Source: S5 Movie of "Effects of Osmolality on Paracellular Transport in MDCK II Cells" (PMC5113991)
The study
The authors change the osmolality of the solution on the apical or basal side of cultured sheets of MDCK II cells (a dog kidney epithelial line), measure ion permeability across the sheet, and examine tight junction proteins, the cytoskeleton and cell structure by light and electron microscopy.

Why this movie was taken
It is part of the live imaging that accompanies the fixed-cell work. A stable MDCK II clone expresses Venus-tagged Lifeact, a fluorescent marker of F-actin (bright in this single-channel greyscale view). The cells were grown for 6 days on the reverse side of a Transwell filter. In the 'apical hyposmotic' condition, NaCl on the apical side is halved (140 to 70 mM) without sucrose to restore osmolality. A companion movie shows the 'apical isosmotic' condition. Imaging began immediately after the solution change, with a 60x lens and camera at 37°C, one frame every 30 s for 30 min (61 frames). The printed clock runs from 00:00 to 00:30, read as hours:minutes. Single panel; no scale bar is shown.

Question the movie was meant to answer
Does the F-actin signal change in the epithelial sheet after the apical solution is made hyposmotic, and if so where, when and how?

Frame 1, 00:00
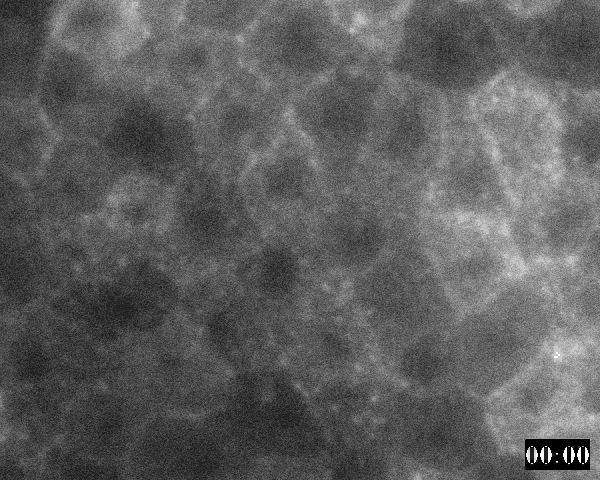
These MDCK II cells form a polarized, confluent sheet whose tight junctions seal the apical space from the basal one. In this line, claudin-2 is known to form paracellular pores that pass small cations and water. A contractile actomyosin belt, coupled to the junctions by proteins such as ZO-1, supports each cell's apical perimeter, while cortical actin backs the membranes and fills the microvilli. Halving apical NaCl removes roughly 140 mOsm, so water should be driven from the apical side into the cells and, through the junctions, toward the basal side. The experiment asks whether this osmotic load alters actin at the cortex or contacts.

At time zero the sheet looks intact: polygonal cells abut without gaps, and Lifeact-Venus marks many shared borders as thin, uneven lines, brighter at some vertices. A diffuse signal, probably unbound probe plus out-of-focus cortical actin, fills the cells, and the dark central areas are probably nuclei excluding it. Neighbours differ in overall brightness, most simply through unequal probe expression, so each cell is best compared with itself over time. In the dim close-up region, borders are barely resolved and no distinct actin-rich structure stands out. I see no clear osmotic response yet, making this a near-baseline state.

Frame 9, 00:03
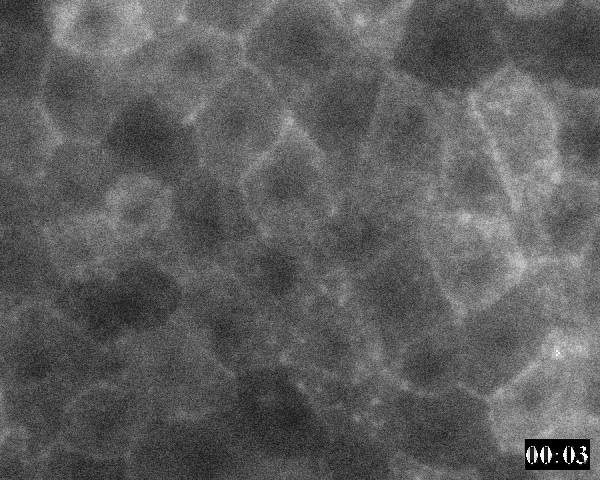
Within the first three minutes the cells show their first brief, local actin events while the sheet's borders become somewhat easier to trace. At about 00:01 a compact Lifeact focus flares on a contact to the right of the diamond-shaped cell, and another on the border of the dim rounded cell below the left-hand dark cell. Each lasts only one to two minutes and both are essentially gone by 00:03. Such short, confined signals fit local actin assembly or a small apical bulge; they come soon after the solution change, but with no earlier frames their cause is open.

Around the bright elongated cell, the hazy Lifeact signal along one long contact resolves into a thin, nearly continuous line, and the diamond-shaped cell gains a clearer outline. Water entry could be responsible, since swelling would stretch the cortex and pull slack contacts straight; neighbours confine each cell sideways, so added volume should go mainly into height. That height change, or focus drift, could equally bring another level of the lateral border into view, and the mottling of the cell bodies hardly changes, so a rise in junctional actin is unproven. The cells stay joined, with no visible gaps.

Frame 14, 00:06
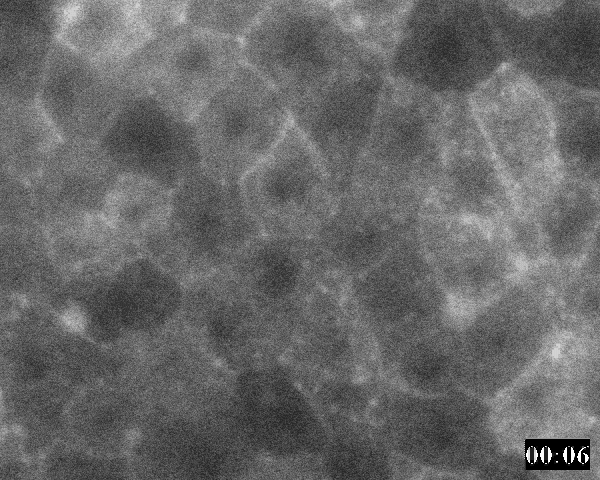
The sheet now builds F-actin at several cell corners and border sites at once, more strongly than the brief foci of the first two minutes, instead of rising evenly along borders. The elongated cell's long contact, clearest at 00:03, loses some of its contrast by 00:04 to 00:05. From about 00:05 a Lifeact patch emerges at the edge of the left-hand dark cell; it starts diffuse and condenses as it brightens, as if actin were being gathered to a point. A broader patch forms at the lower vertex of the bright polygonal cell on the right, a smaller spot brightens near the first patch at the sheet's left margin, and the dim rounded cell below flares again at the border it used at 00:01. The elongated and diamond-shaped cells keep traceable outlines, so a sheet-wide focus shift cannot explain these patches.

Corners where three or more cells meet concentrate tension, so osmotic load may trigger local actin assembly or actomyosin contraction there. Alternatively, the surface may be bulging at these corners, stacking more actin into the light path; a single plane cannot separate these. Cell outlines stay nearly constant and no gaps open.

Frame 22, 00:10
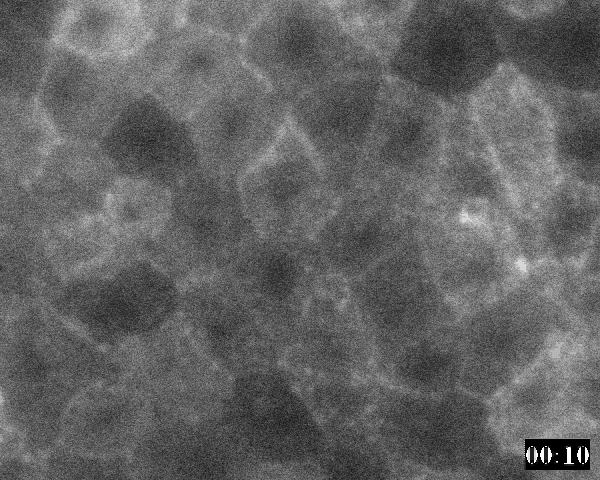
The cells' corner F-actin accumulations now prove transient and unsynchronised, and a small actin-lined ring forms at one contact. The Lifeact patch beside the left-hand dark cell is brightest near 00:07, then fades and is gone by 00:10, leaving a thin continuous border; the spot at the sheet's left margin fades with it. The patch at the lower vertex of the right-hand polygonal cell disperses by 00:07. That cell's upper edge brightens at about 00:08, and by 00:09 a dim ring with a dark centre stands on this bright base, on the side of the neighbour above. The hazy signal at its right-hand corner condenses into a small bright spot by 00:10.

Lifetimes of a few minutes suggest pulses of actin assembly and disassembly, perhaps Rho-driven. In frog embryo epithelium, local RhoA activation followed by actin polymerization repairs stretched, leaking tight junctions (PMC8305272); whether these patches do so is a guess, since neither Rho nor leakage is seen. The hollow ring points instead to a bulge or fluid-filled pocket with actin around it, so more than one process may be at work. Borders reappear without gaps, arguing against lasting damage.

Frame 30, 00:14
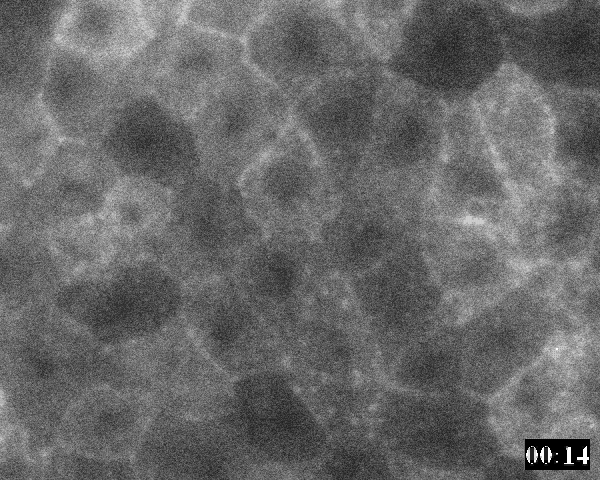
The cells' actin structures now differ in fate: the right-hand polygonal cell's corner spot disperses, while the ring on its upper edge persists for minutes and then collapses to a bar. The corner spot stays compact to about 00:12 and has spread into haze by 00:13 to 00:14, fitting the earlier pulse-like turnover. The ring, about a fifth of a cell's width across, keeps its dark centre from 00:10 onward and is clearest near 00:13; by 00:14 its rim dims and the bright base flattens into a short bar along the contact.

A hollow, actin-lined profile that lasts about five minutes suits a fluid-filled bulge better than a simple actin pulse. Other work on MDCK II cells under this gradient found blebs between tight junction strands, with changes in actin filaments (PMC6678979), so the dark centre may be water trapped at the junction and pushing the neighbouring membrane aside. A cortical bleb cut in cross-section or an actin-coated vacuole remains possible. The bar may be cortical actin closing over or reinforcing that contact, though neither is shown. Borders among the upper-left cells also look clearer, possibly a focus effect. Cells stay joined without visible gaps.

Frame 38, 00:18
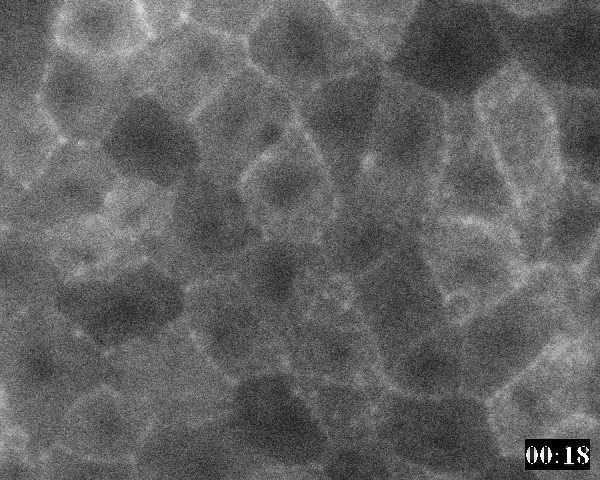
Small rounded structures now appear beside the cells' contacts while the earlier actin bar disperses, so the response is shifting sites rather than spreading evenly. The bar on the right-hand polygonal cell's upper edge softens after about 00:15 into a Lifeact-marked arc that outlines the cell's shoulder by 00:18. At that cell's lower vertex a small ring with a dark centre takes shape from about 00:17, with a bright spot at its side. A round, Lifeact-poor spot, first hinted near 00:16, has formed next to the diamond-shaped cell's upper-left border. A compact Lifeact focus arises by 00:18 to that cell's right, close to the contact that flared at 00:01, so some contacts respond more than once.

Dark centres beside contacts suit blebs of the kind reported between tight junction strands (PMC6678979), where water may collect because it crosses some parts of the junction faster than others. The companion claudin-2 movie under the same condition shows comparable low-signal circles at contacts. Water crossing claudin-2 pores could therefore load these sites, but that is a guess here, and intracellular vacuoles remain possible. Many borders look clearer, consistent with tension, but focus contributes. Cells remain joined, with no visible gaps.

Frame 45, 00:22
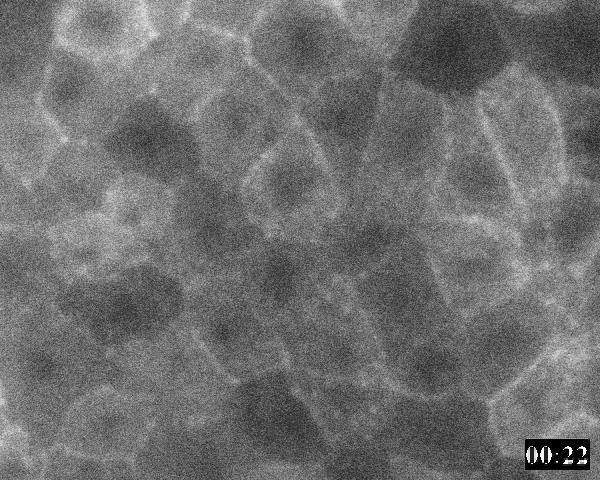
The cells are clearing most of their local structures and regaining actin borders, so these sites again look reversible. The Lifeact focus to the right of the diamond-shaped cell peaks near 00:19 and is gone by about 00:20. The small ring at the right-hand polygonal cell's lower vertex loses its bright side spot but keeps a dark centre to about 00:21, and only at 00:22 do the two contacts meet cleanly there again. The Lifeact-poor spot beside the diamond-shaped cell holds over the same minutes, to about 00:21, and is barely visible by 00:22.

Both dark-centred structures therefore last about five minutes and disappear together, while the solid focus lasts about two, which supports two kinds of event. Loss of a dark centre fits a pocket whose fluid drains through or out of the junction, or a vacuole emptying or leaving the focal plane; neither emptying nor retraction is resolved. The polygonal cell's shoulder arc persists, while haze gathers at its right-hand corner, so activity has not stopped. The elongated cell's long border gains contrast across this interval, as tension or focus could cause. Outlines barely change and no gaps open, consistent with a sheet that tolerates the load.

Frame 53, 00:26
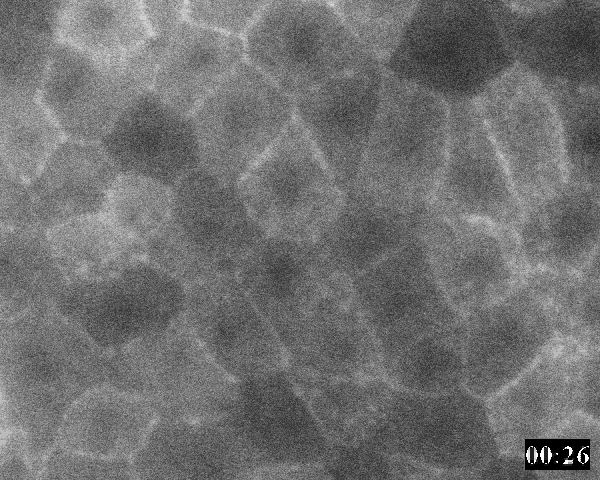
The cells keep remodelling actin locally, and activity returns, more weakly, to a site used earlier: the right-hand polygonal cell's upper edge. A compact Lifeact focus emerges within its shoulder arc from about 00:23, is strongest between 00:24 and 00:25, and softens into a short arc by 00:26. The haze at this cell's right corner stays prominent to about 00:24, then thins. The repeat could mean that this contact is under lasting strain, so that cortical actin is assembled there again, but the second accumulation is smaller than the first, and no ring with a dark centre accompanies it. A fluid-filled pocket is therefore less supported here than simple actin gathering.

The diamond-shaped cell's upper-left border, where the Lifeact-poor spot sat, regains a straight, continuous actin line from about 00:24. This fits a contact closing and being pulled taut after a bulge or vacuole disappeared, though focus may help, since the elongated cell's long border loses a little contrast by 00:26 without breaking. Neighbours and outlines are maintained without visible gaps.

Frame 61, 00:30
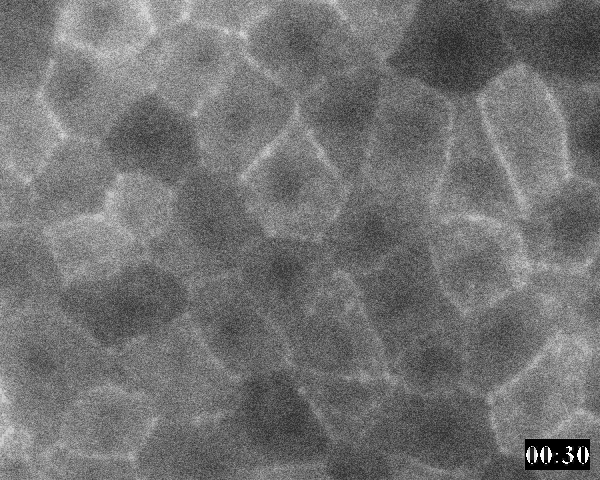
The cells end the half hour with several clearer, straighter F-actin borders and no new ring or strong patch, still joined without visible gaps. The elongated cell's two long borders regain contrast by about 00:27 and keep it, and the diamond-shaped cell's upper borders are now nearly straight lines. The right-hand polygonal cell's upper edge and right corner stay bright to the end, now as parts of a continuous outline rather than isolated spots. The lower-right cell shows a firmer border, but its corner remains mottled, so its cortex has not clearly smoothed.

Overall, the cells answer with brief, scattered actin events at contacts and vertices rather than a sustained rise in junctional actin. Other work on MDCK II cells reports that this osmotic gradient induces blebs between tight junction strands and straightens contacts, and that both are absent without claudin-2 (PMC6678979), which supports reading the rings as fluid-filled pockets at junctions. The isosmotic companion shows no comparable flashes or rings, so these are probably osmotic; its borders also become clearer with time, so border sharpening alone is not. Water flow and permeability are not shown in this movie.

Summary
MDCK II cells form a sheet sealed by tight junctions and supported by junctional and cortical actomyosin. Halving apical NaCl should drive water into the cells and, through claudin-2 pores, toward the basal side, loading cortex and contacts.

At 00:00, Lifeact marks hazy, uneven borders and mottled cell bodies. Two brief foci flare at contacts as early as 00:01, and borders become easier to trace by 00:03. From about 00:05, stronger F-actin patches form at several vertices and borders, and most disperse within minutes. From about 00:09 to 00:14, an actin-lined ring stands at the right-hand polygonal cell's upper edge, is clearest near 00:13, and then flattens into a bar. A second ring and a Lifeact-poor spot appear beside other contacts near 00:16–00:17 and last to about 00:21. They are probably fluid-filled blebs at the junction, of the kind reported between tight junction strands in these cells (PMC6678979), though vacuoles remain possible. Actin gathers again, more weakly, at that upper edge around 00:24. By 00:30 several cells have clearer, straighter borders. They keep their neighbours, with little change in overall outline and no visible gaps, so the sheet appears to bear the load.

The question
Yes, locally: after the apical solution becomes hyposmotic, brief F-actin accumulations and dark-centred structures arise at vertices and contacts, from 00:01 and most strongly between 00:05 and 00:14, with further events to about 00:24. Solid foci last about one to five minutes and the dark-centred structures about five. The isosmotic companion shows no event of comparable strength in the same 30 minutes, while the second hyposmotic movie does, so an osmotic cause is likely, with only one or two movies per condition.

Across the sheet the answer is weaker. Borders of the diamond-shaped and elongated cells grow straighter and stand out more, which fits tension or swelling. However, borders also become clearer with time in the isosmotic movie, and slow brightening on one side of the field occurs in both, so focus, cell height or illumination could produce much of this. A sustained rise in junctional actin is not shown. One plane and no pre-change frames leave apical-basal position and the true baseline unresolved.

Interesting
1. Some contacts are used more than once: the lower-left rounded cell's border (00:01–00:02 and 00:05–00:06), the contact to the right of the diamond-shaped cell (00:01–00:02 and 00:18–00:19), and, more weakly the second time, the polygonal cell's upper edge (about 00:08–00:14 and 00:23–00:25). These may be weak or strained sites. I am confident of the first two recurrences but unsure of the cause. Imaging ZO-1 or claudin-2 with Lifeact, in wild-type and claudin-2-deficient cells, would test whether junction defects or pores predict such sites.

2. Patches appear asynchronously although all cells received the same solution, suggesting local thresholds and perhaps Rho-driven pulses. I am fairly sure of the asynchrony, but Rho involvement is a guess. A Rho activity sensor, ROCK inhibition and a membrane marker imaged in three dimensions would separate actin pulses from blebs.

3. Two kinds of event seem to coexist: solid foci, and dark-centred structures that may or may not carry an actin rim. The companion claudin-2 movie shows low-signal circles at contacts, as expected if fluid separates junction strands. That the dark centres here are the same structures is a guess. Two-colour imaging of claudin-2 and Lifeact with a fluorescent dye in the apical or basal fluid would show whether the pockets lie between cells, and whether actin gathers before or after they open.

